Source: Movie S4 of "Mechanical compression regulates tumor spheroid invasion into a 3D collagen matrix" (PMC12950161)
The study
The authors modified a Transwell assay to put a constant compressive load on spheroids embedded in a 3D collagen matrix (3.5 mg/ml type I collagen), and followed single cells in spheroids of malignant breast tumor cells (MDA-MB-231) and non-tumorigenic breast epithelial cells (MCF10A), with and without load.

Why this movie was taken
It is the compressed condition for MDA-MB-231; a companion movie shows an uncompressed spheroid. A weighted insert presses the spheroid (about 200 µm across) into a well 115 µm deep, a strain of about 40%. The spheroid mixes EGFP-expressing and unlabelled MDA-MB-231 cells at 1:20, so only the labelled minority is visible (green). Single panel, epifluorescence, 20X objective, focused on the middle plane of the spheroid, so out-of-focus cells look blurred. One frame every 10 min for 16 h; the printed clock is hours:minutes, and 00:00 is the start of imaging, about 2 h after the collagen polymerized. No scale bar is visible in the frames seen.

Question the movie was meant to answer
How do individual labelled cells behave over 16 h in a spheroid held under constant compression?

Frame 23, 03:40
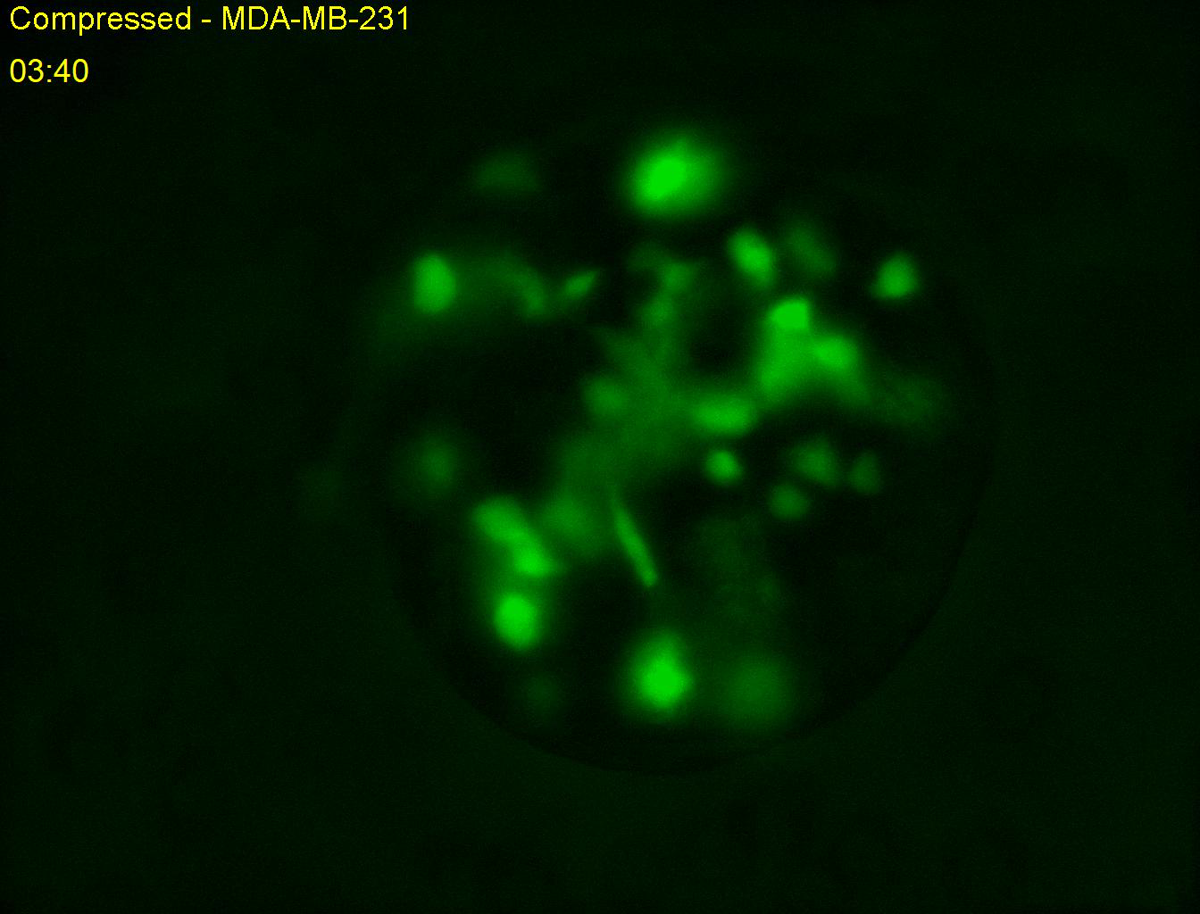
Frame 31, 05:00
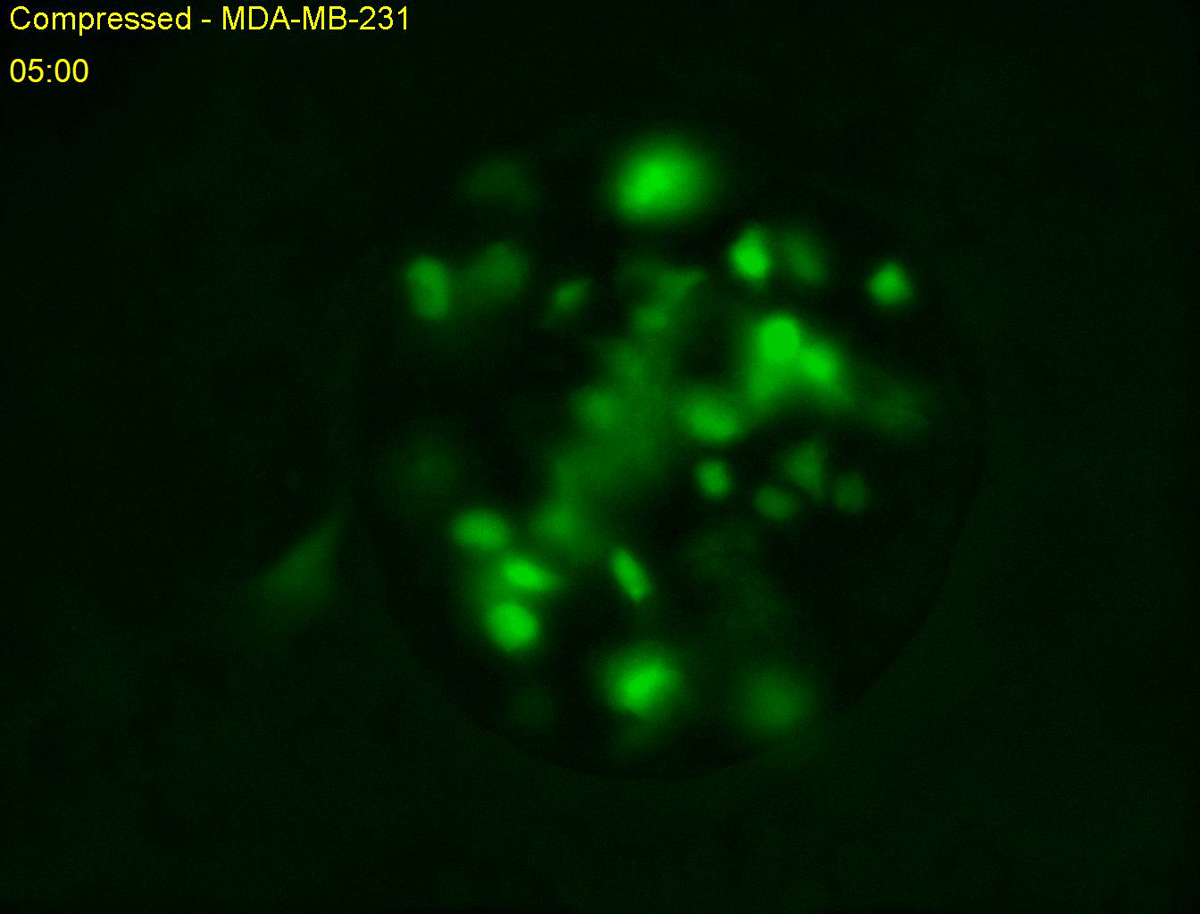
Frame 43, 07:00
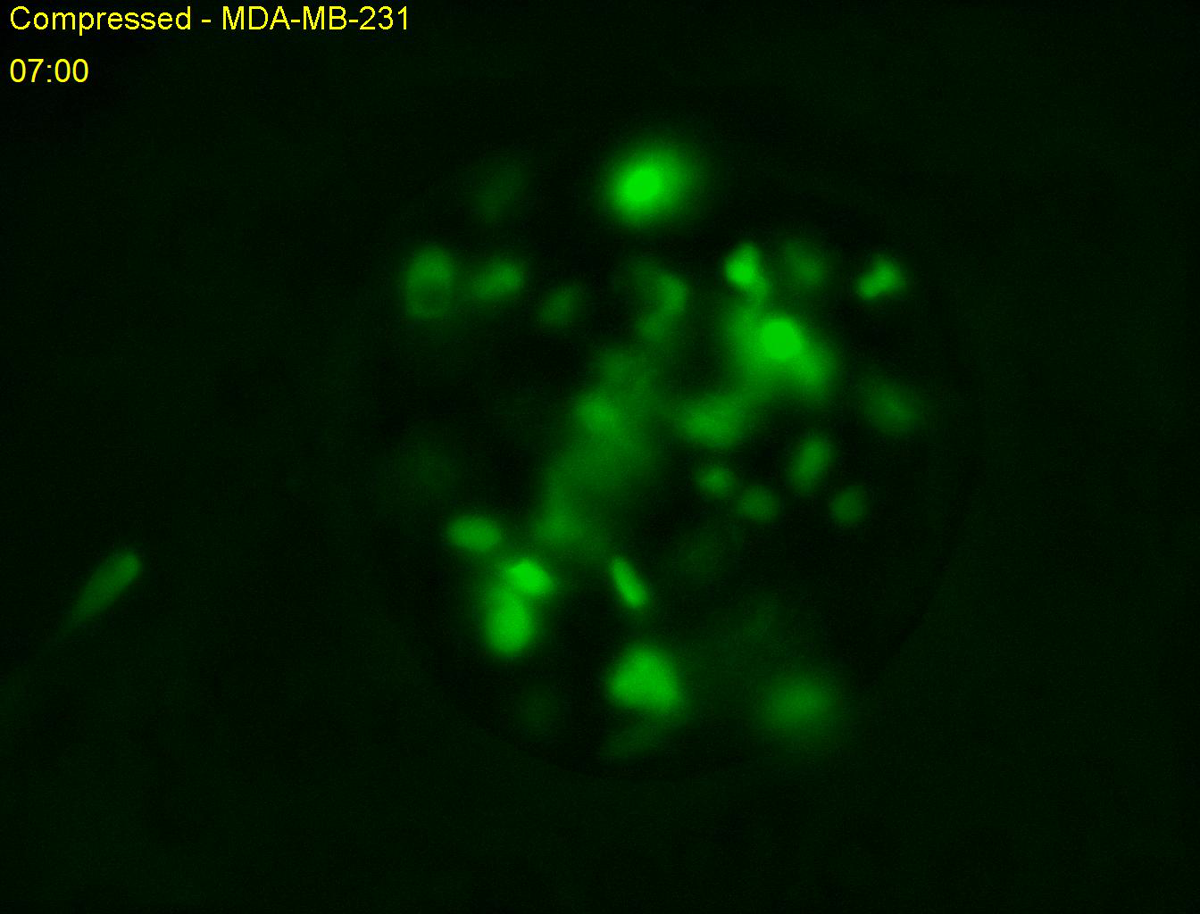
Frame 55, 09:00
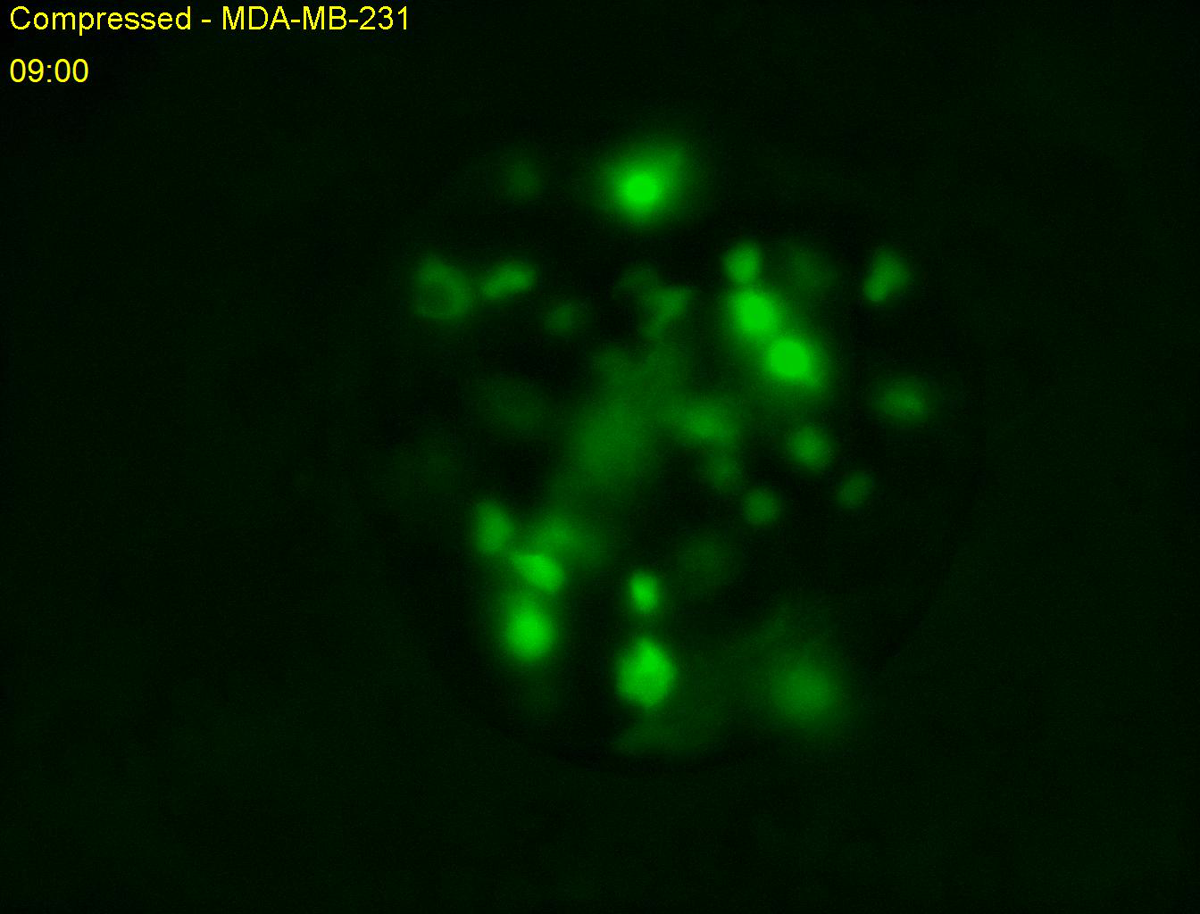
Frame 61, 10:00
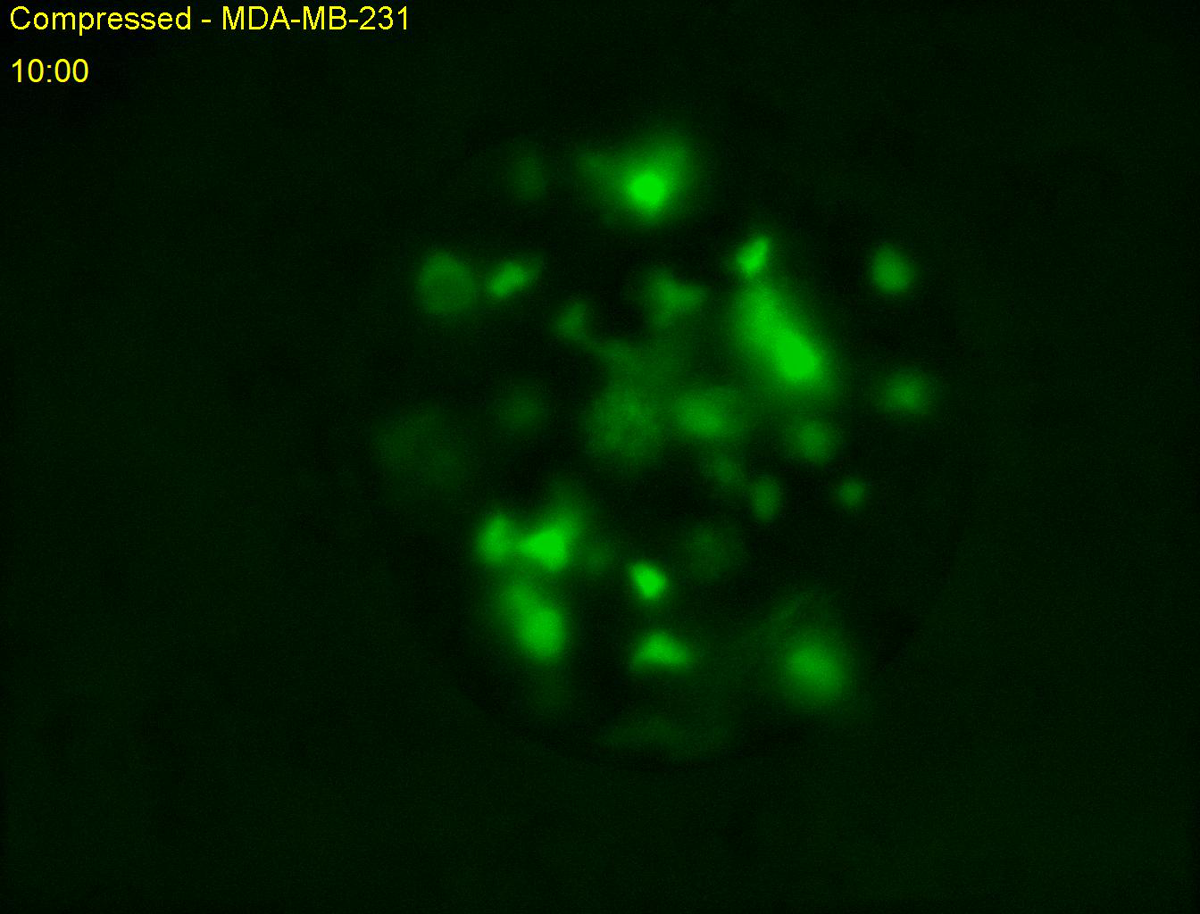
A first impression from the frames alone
Successive labelled cells use the same short stretch of border, then take different paths in the collagen. Seen: the first invader's protrusion tip appears outside this stretch at about 02:50-03:30 and its body leaves just beside it by 05:00. The second invader straddles nearly the same place at 10:30, and by 15:30 another cell forms a crescent inside the same sector. Other rim sectors hold labelled cells for 16 h without a far-travelling exit. Outside, the paths diverge: the first cell goes obliquely away, while the second goes outward, turns along the border and leaves in another direction. Inference: there may be a local weak point, opened gap or favourable fibre arrangement at the border that later cells reuse. The divergence suggests the shared feature is the exit and not a long tunnel. Only about 1 cell in 20 is visible, so unlabelled leaders may also have passed. Two or three events can coincide by chance.

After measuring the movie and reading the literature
Labelled cells followed unlabelled cells out, anywhere around rim
In one squeezed ball of cancer cells, two glowing cells left about one cell width apart, but the bright-field film of the same ball shows cells leaving on all sides, and one of the two glowing cells came out just behind an unlabelled pair.

First, what could not be tested: collagen was not imaged, no protease block was filmed, and no second compressed MDA-MB-231 spheroid is available. The cause of any site reuse is therefore open, and everything below concerns one spheroid.

Two of the three claimed users of the stretch really left there. The first labelled cell's tip reaches the rim at 173 degrees at 03:30 and its body crosses at 167 degrees at 04:40; the second crosses at 177 degrees at 11:40. They are about 20 µm apart, one cell width, and their later paths diverge. The third, the crescent, stays inside, its centroid at 91-93 µm against a rim near 117 µm.

The decisive evidence is the compressed half of Movie S1, the bright-field channel of this same spheroid. Its background registers with S4 and the control half does not; labelled cells land on bright-field cells. Bright field shows unlabelled cells too. By about 11.5 h I read 13 separate appearances outside the rim, on all sides, with no preferred direction overall. The apparent silence of other sectors is mainly sparse labelling. With five labelled crossings, some pair within 10 degrees is about a coin toss.

Bright field also shows how the second cell left. An unlabelled cell was outside by 09:40, a small bright unlabelled cell joined it, and the labelled cell queued behind them. The pair was detached by 11:30 and the labelled cell crossed within 10 minutes, later stalling beside the pair. This sequence is seen once, in one of two far-travelling labelled cells. That leaders cleared the way is inference.

Evidence against my reading: the first three exits were all on the left within 62 degrees (p = 0.09); late activity there exceeds its uniform share; both far-travelling labelled cells used this sector. My list of separate appearances cannot test reuse elsewhere, and the automatic detector also fired in the control (17 of 36 sectors by the end), so angles rest on eye reading. Against a lasting gap, the border looked closed for about 4.5 h after the first exit, its edge brightening as in neighbouring sectors; a gap in collagen would be invisible.

The paper's Fig. 4a outlines invaders around this spheroid, including the unlabelled pair, and Fig. S4 plots rising invasion, but exit sites are not analysed. Followers using leaders' tracks are known from other spheroids.

Verdict: two nearby labelled exits confirmed; third exit and special sector not; weak-point reading not supported; one leader-follower sequence of a known kind.

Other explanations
(a) Pure coincidence of independent exits, including the queue behind the pair (about 12%): two random exits fall within 10 deg in 5.5% of cases, any pair of 5 labelled crossings in 45%, any pair of 12 exits in 99%. The sector was chosen after seeing it. The close timing at frames 70-71 speaks against coincidence for the second exit.
(b) Lasting weak point or gap opened by the first cell and reused (about 8%). For: the next, unlabelled, exit overlaps the first to within a few degrees; the left-side bias listed above. Against: no visible break there for about 4.5 h; the bright edge rose (153 to 175 grey levels) as in neighbours (150 to 184; 162 to 177), although a far quiet sector barely changed (148 to 152). A collagen gap would be invisible.
(c) Pre-existing favourable fibres or a rim notch near 160 deg making the left side easier (about 4%): cannot be tested without collagen imaging.
(d) Focus or registration artefact (about 1%): both exits are seen in two channels.

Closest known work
Nearest opened: PMC9343607 (passages; 4T1/67NR spheroids in collagen): leader cells degrade collagen and leave microtracks that non-invasive cells fill. Same: a follower leaves after a leader. Different: two cell lines, no compression, protease dependence shown. What is left here as new is one like-with-like sequence in one compressed spheroid, without evidence of a track. PMC12950161 (opened; source): same spheroid, rim-wide invasion counted, no exit-site analysis. PMC10753497 (opened, passages): states that proteolytic tracks guide cells and fill with followers; a cleft assay. PMC11078555 and PMC4791242 (abstract openings only): cell escape and contractility in spheroids; no exit-site reuse there.

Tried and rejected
Automatic rim activity as an exit count: failed its control, marking 17 of 36 sectors in the uncompressed half by the end; the control rim fit was poor. Late activity also mixes debris and rounded cells. Automatic episode list: merged neighbouring exits. Brightest-edge rim radius: unstable at 175-180 deg because of a debris ring. Nearest-neighbour test on eye-read angles: biased towards spacing, not used as evidence against reuse. Crescent as a third exit: rejected by its radius.

